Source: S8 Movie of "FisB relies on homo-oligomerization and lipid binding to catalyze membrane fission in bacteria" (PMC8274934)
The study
The authors ask how FisB, a protein needed for the final membrane fission step when Bacillus subtilis makes spores, reaches its place in the cell. One of several things they test is whether the machinery that builds the cell wall plays a part, so they film fluorescent proteins with and without a drug that blocks wall synthesis.

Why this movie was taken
It is a comparison movie that shows Mbl, a protein linked to cell wall synthesis, rather than FisB. One cell of strain BDR2061 is cropped from a larger field. GFP-Mbl (grey, single channel) was induced with xylose in growing cells. Fosfomycin (50 µg/ml), an inhibitor of cell wall synthesis, was added 45 min before imaging and was also in the 2% PBS agar pad. TIRF microscopy, which shows mainly fluorescence near the coverslip; 488 nm excitation, 50 ms exposure; the parent movie was taken at 1 frame per second. This file has 20 frames of 30 by 30 pixels, with no printed clock. Scale bar 5 µm according to the caption.

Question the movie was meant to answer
How do GFP-Mbl spots behave over time in a cell whose wall synthesis is inhibited?

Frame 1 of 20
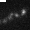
Mbl is one of the bacterial actins of *B. subtilis*, a relative of MreB. From other work, these proteins form short, membrane-bound filaments on the inner face of the plasma membrane, where they travel with the elongation (Rod) machinery: RodA, which polymerises new peptidoglycan, and the class B penicillin-binding proteins PBP2A and PbpH, which crosslink it (PMC5467245). In growing cells many of these filaments travel around the rod's circumference, roughly across its long axis. Mbl does not power this movement; wall insertion by the synthases pulls the complex along. Fosfomycin blocks MurA, the first committed step in making peptidoglycan precursors, so the synthases should run short of lipid II. The test is whether Mbl assemblies stay in place once that drive is removed.

After about 45 min of drug, this cell still holds GFP-Mbl in discrete patches strung along what is probably its long axis, so Mbl has not dispersed into an even membrane signal. A compact spot lies mid-chain, the brightest patch lies toward one end, and fainter, irregular patches, probably several unresolved assemblies, lie toward the other. The faint ones may hold fewer molecules or sit farther from the coverslip. The cell outline is not visible, and one frame cannot show whether the patches move.

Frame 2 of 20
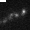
The Mbl assemblies hold their places over this interval. The brightest patch, the mid-chain spot and the fainter patches toward the other end all reappear in the same order, with shifts smaller than a spot's width. If the frames are 1 s apart, as in the parent movie, small molecules diffusing freely in the membrane would probably have spread well beyond a spot, so each patch behaves as a filament or cluster held at the membrane.

This does not yet show that fosfomycin has stopped the wall-driven motion. In growing cells, Mbl moves only tens of nanometres per second, so even an active complex would hardly shift in one such step. A longer run is needed to separate arrest from slow travel.

The brightest patch looks rounder, with its dim extension still attached, and the faint patches change outline slightly. At this coarse sampling and low signal, that is probably noise rather than filament remodelling.

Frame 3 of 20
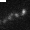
The Mbl assemblies stay anchored for another interval: the brightest patch, the mid-chain spot and the fainter patches keep their order and spacing, and none travels as far as its own width. Mbl therefore still behaves as membrane-held clusters or filaments, but the elapsed time remains too short to tell arrested wall synthesis from slow travel.

The mid-chain assembly looks drawn out across the probable cell axis, in the direction expected of circumferential Mbl filaments. It already had a faint extension on that side in the previous frame, so this could be a short filament, or two close assemblies, rather than one that has begun moving.

The two neighbouring faint assemblies now separate more clearly, supporting the idea that the dim region holds several. Their hollow or uneven outlines, and the lower peak of the brightest patch, are within what noise at this sampling could produce, so they do not show Mbl filaments disassembling.

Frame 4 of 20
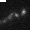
The Mbl assemblies remain fixed along the cell. The brightest patch and the mid-chain assembly keep their positions to within a fraction of a spot's width, and the fainter ones still occupy the same stretch. Over three intervals, about 3 s if the parent rate applies, a complex pulled by active wall synthesis would probably have covered only around 0.1 µm, so this persistence fits a fosfomycin arrest but does not yet prove one.

The mid-chain assembly is more compact but still tilted across the probable cell axis. That recurring tilt fits a short filament or two close assemblies held in place, and its lower end has not travelled away.

The two faint neighbouring assemblies, which I took as more clearly separated last time, now blend into one uneven band. Their apparent separation was therefore not secure, and neither splitting nor fusion of Mbl filaments can be inferred from such weak signal.

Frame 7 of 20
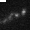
The Mbl assemblies are still parked where they were, and the case for arrest is beginning to build. If frames are 1 s apart, about 6 s have now passed since the start. At the roughly 40 nm per second reported for MreB in growing cells (PMC7468405), an active complex should have covered about 0.2 µm, nearly half the width of these spots. Instead, the centres of the brightest patch and the mid-chain assembly have barely shifted, with no steady drift across the cell. This is what I would expect if fosfomycin has starved the synthases of lipid II, leaving Mbl bound to the membrane with nothing pulling it. Even in growing cells only a fraction of patches travels directionally (PMC5467245), however, so two still assemblies in one drugged cell leave the drug's role an inference.

The mid-chain assembly looks forked, then round, then slightly broad, but these changes are no larger than the noise. Averaged over the frames so far it is steadily drawn out by about a third, obliquely across the probable cell axis, as a short filament or two close assemblies held in place would be. The brightest patch's lower peak and the faint assemblies' changing outlines likewise do not establish Mbl loss or remodelling.

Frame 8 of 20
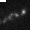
The Mbl assemblies stay parked for another interval. The brightest patch is centred where it was, and the mid-chain assembly shifts by only a small fraction of its width, no more than its earlier wobble. With about 7 s elapsed if frames are 1 s apart, still without steady travel across the cell, the cell continues to look like one whose synthases have too little lipid II to pull Mbl along.

The brightest patch has regained a high, compact peak. Its earlier dimming was therefore not a lasting loss of Mbl to disassembly or bleaching, and is within the noise of single frames.

The mid-chain assembly again shows clearly its oblique elongation across the probable cell axis, in the same direction as before. Random noise would not keep choosing one direction, so the elongation probably belongs to Mbl itself: a short filament held roughly around the circumference, or two close assemblies. The fainter Mbl keeps its stretch of the cell, with only its uneven outline changing.

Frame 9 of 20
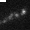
The Mbl assemblies remain parked, now for about 8 s if frames are 1 s apart. The brightest patch and the mid-chain assembly both keep their centres, moving by only a few hundredths of a spot's width since the last frame. A membrane-held complex with no net pull would look like this, whereas one drawn along by active synthases would add displacement frame after frame. That still fits lipid II starvation under fosfomycin, though this cell alone cannot show that the drug is the cause.

The mid-chain assembly looks rounder to the eye but is still slightly drawn out along the same oblique line, so its underlying shape has not changed.

The dim extension beside the brightest patch now stands out as its own weak spot, in the place it has occupied since early in the movie. It may be a separate, smaller Mbl assembly held beside the larger one, rather than a piece that has just broken off. The fainter Mbl toward the other end keeps its stretch of the cell, with only its unevenness changing.

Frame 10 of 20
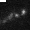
The Mbl assemblies are still held in place, with no net travel of the brightest patch or the mid-chain assembly after about 9 s at the parent rate. An active complex moving at the tens of nanometres per second known from growing cells should by now have covered about 0.3 µm, more than half the width of these spots. The lack of displacement therefore continues to favour stalled, lipid II-starved synthases, with Mbl still bound to the membrane.

The weak spot beside the brightest patch keeps its place but is again bridged to it. This fits a small neighbouring assembly at the limit of resolution, and the bridge is not evidence that the two have fused.

The mid-chain peak is sharper, while the brightest patch and the faint Mbl farthest from it are dimmer. Such opposite changes within one interval argue against uniform bleaching or general filament loss, and are within the earlier flicker.

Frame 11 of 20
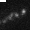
The Mbl assemblies stay anchored through this interval, about 10 s into the movie at the parent rate. The brightest patch keeps its centre, and the mid-chain assembly moves by only a fraction of its width, within its earlier wobble. This still fits synthases short of lipid II and no longer pulling Mbl around the cell, though this drugged cell cannot by itself tie the arrest to fosfomycin.

The mid-chain assembly keeps its oblique elongation across the probable cell axis, this time with a dimmer shoulder beside its peak. The shoulder is within noise, but the unchanged direction supports a short filament, or two close assemblies, held in place over one travelling complex.

The weak spot beside the brightest patch is more distinct again without moving away, as a held neighbour would be. The fainter Mbl once more looks like two uneven pieces, a change seen and reversed before, so it does not show a filament breaking.

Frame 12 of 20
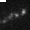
The Mbl assemblies stay held at the membrane, now for about 11 s at the parent rate. The brightest patch moves by only a small fraction of its width, and the mid-chain peak stays almost where it was. Active synthases would probably have carried a complex several tenths of a micrometre around the cell by now, so the lack of travel still fits complexes stalled for want of lipid II, with fosfomycin as the likely cause.

The mid-chain assembly still lies obliquely across the probable cell axis, now as one tapered streak rather than a peak with a shoulder. Its direction is the one it has had since the start, which supports a short filament held roughly around the circumference, though two close assemblies could blur into the same shape.

The weak neighbour of the brightest patch also persists in place. The fainter Mbl assemblies keep their positions while their brightness shifts unevenly, within the earlier flicker, so there is no sign of filament loss.

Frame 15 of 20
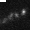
The Mbl assemblies remain arrested through about 14 s at the parent rate. By now a complex pulled by active synthases should have crossed much of the narrow strip of membrane that TIRF lights up, so some patches should be leaving and others arriving. An untreated cell filmed on the same kind of pad (S6 Movie) does this: one Mbl spot brightens and fades away within about 15 s. Here the brightest patch and the mid-chain assembly stay where they were, and no new assembly appears. The same set staying in view is strong evidence that the cell's synthases, probably starved of lipid II by fosfomycin, no longer drive Mbl around the wall.

The mid-chain assembly looks broad, then compact, then elongated, without net travel, and ends dimmer while the brightest patch sharpens. These opposite changes are within the noise of single frames and are not bleaching or remodelling.

The weak neighbour of the brightest patch blurs into its edge as a shoulder, so whether it is a separate assembly stays open. The fainter Mbl briefly looks like one band and then uneven again, showing neither fusion nor breakage.

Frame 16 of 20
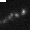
The Mbl assemblies stay parked, about 15 s into the movie at the parent rate. The mid-chain assembly looks more compact and slightly brighter on nearly the same centre, and the brightest patch shifts by only a fraction of its width as it dims and broadens slightly. These are single-frame fluctuations around fixed assemblies. Mbl therefore stays clustered at the membrane without being carried around the cell, as expected if fosfomycin has left the synthases too little lipid II to pull it.

Beside the brightest patch, the weak neighbour is partly resolved again in its usual place. Its return there after blurring out makes a second, smaller held assembly somewhat more likely, though the two remain near the resolution limit.

The fainter Mbl next to the mid-chain assembly again looks like two pieces, a reversible change that does not show a filament breaking. Weak signal at the cropped end of the chain is a little stronger, but too marginal to call an arriving assembly.

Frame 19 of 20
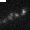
The Mbl assemblies stay locked in place through about 18 s at the parent rate. An active complex in a growing cell should by now have travelled roughly half a micrometre or more around the rod, yet the brightest patch and the mid-chain assembly keep their centres to within a fraction of a spot's width. This is still best explained by synthases short of lipid II. The PBS pad supplies no nutrients, and Mbl is known to travel more slowly in poor media (PMC5467245), so hunger could add to the effect. It does not account for the arrest, because many Mbl spots in untreated cells on the same kind of pad (S5 Movie) still travel, though slowly, over a run of the same length.

The mid-chain assembly keeps its slight oblique elongation across the probable cell axis, again without travel, as a short held filament or two close assemblies would. The brightest patch sharpens and then dims, with its weak neighbour still attached as a tail.

The fainter Mbl merges and separates reversibly, and the weak signal at the cropped end shows no clear rise, so no assembly can be said to have arrived there.

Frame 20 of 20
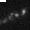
The Mbl assemblies end the movie where they began, after about 19 s at the parent rate. The brightest patch and the mid-chain assembly keep their centres to within a fraction of a spot's width, with any steady drift below about 2 nm per second, so Mbl remains clustered at the membrane but is not carried around the cell. The simplest reading is that fosfomycin has starved the synthases of lipid II and removed the pull on Mbl. The study's untreated cells on the same kind of pad, in which Mbl spots come and go over the same time, support this. Mbl arrest then serves as a check that the drug works, against which FisB's behaviour could be judged.

The mid-chain assembly is still slightly elongated, obliquely across the probable cell axis, and the brightest patch keeps its weak neighbour as a tail. One fainter assembly rounds up while the one beside it becomes patchier, within the earlier flicker. Total Mbl signal has sunk by only about 6%, probably slow bleaching. Mbl signal at the cropped end is stronger than last frame, but one such rise cannot establish an arrival.

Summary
Mbl is a bacterial actin that forms short filaments on the inner face of the membrane. From other work, RodA and its partner transpeptidases, inserting new wall, pull many of these filaments around the rod's circumference. Fosfomycin blocks MurA, so after 45 min the synthases are probably short of lipid II and the pull should fail. Throughout the movie, about 19 s if frames are 1 s apart, this cell keeps the same chain of GFP-Mbl assemblies. The brightest patch and the mid-chain assembly wobble by about 10–20 nm, no more than noise largely explains, and any steady drift is below about 2 nm per second. At the roughly 40 nm per second reported for MreB in growing cells (PMC7468405), an active complex should have moved about 0.7 µm. The flicker, the changing outlines and the merging and separating of the fainter Mbl are no larger than single-frame noise around fixed assemblies. Total signal falls by only about 6%. Signal at the cropped end fluctuates without a lasting rise; the chain simply continues past the crop.

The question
In this cell, GFP-Mbl spots remain discrete assemblies at the membrane and stay in place, without steady movement. Frames 1, 4, 10, 15 and 20 show this best; the early frames alone span too little time. The answer is clear for the two main assemblies and weaker for the fainter ones, which also keep their pattern but are hard to separate. This movie has no untreated cell, but the study's companion movies do. On the same kind of pad without drug (S5 and S6 Movies), Mbl spots come and go within the same 20 frames, and roughly two in five tracked spots travel steadily, mostly at about 10–25 nm per second; with drug (S7 Movie) fewer than one in ten do. The pad may therefore slow Mbl, but it does not stop it, and fosfomycin is the likely cause of the arrest. The caption's 5 µm scale bar cannot be right for this crop: scaled from the wider-field movie, the bar is about 1 µm, the crop about 4.7 µm across and the mid-chain spot 0.4–0.5 µm wide. The movie shows nothing directly about FisB.

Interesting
First, Mbl stays clustered although it no longer travels, suggesting that assembly and membrane attachment do not need ongoing wall insertion. I am fairly confident of the persistence, less of the interpretation. Comparing spot number, intensity and residence time with and without drug, then during washout, would test whether the same assemblies resume moving.

Second, the mid-chain assembly is steadily elongated, about 1.3 times longer than wide, at roughly 55° to the chain, although single frames make it look round or streaked. It could be a stalled filament that keeps a roughly circumferential orientation, or two close assemblies. In other work MreB and Mbl filaments stay oriented around rod-shaped protoplasts without directional movement (PMC5854468), so an oriented stalled filament is plausible. Confidence is moderate for the shape, low for its cause; super-resolution imaging with a membrane stain would decide.

Third, the brightest patch has a steady shoulder on one side, perhaps a small neighbouring assembly, and in the wider-field movie it is the last patch of the chain, so it probably lies near a cell end. It could hold more filaments, sit at a local site near the pole, or simply lie closer to the coverslip. Confidence is low; intensity calibration, imaging at several TIRF depths and a pole or division marker would separate these.

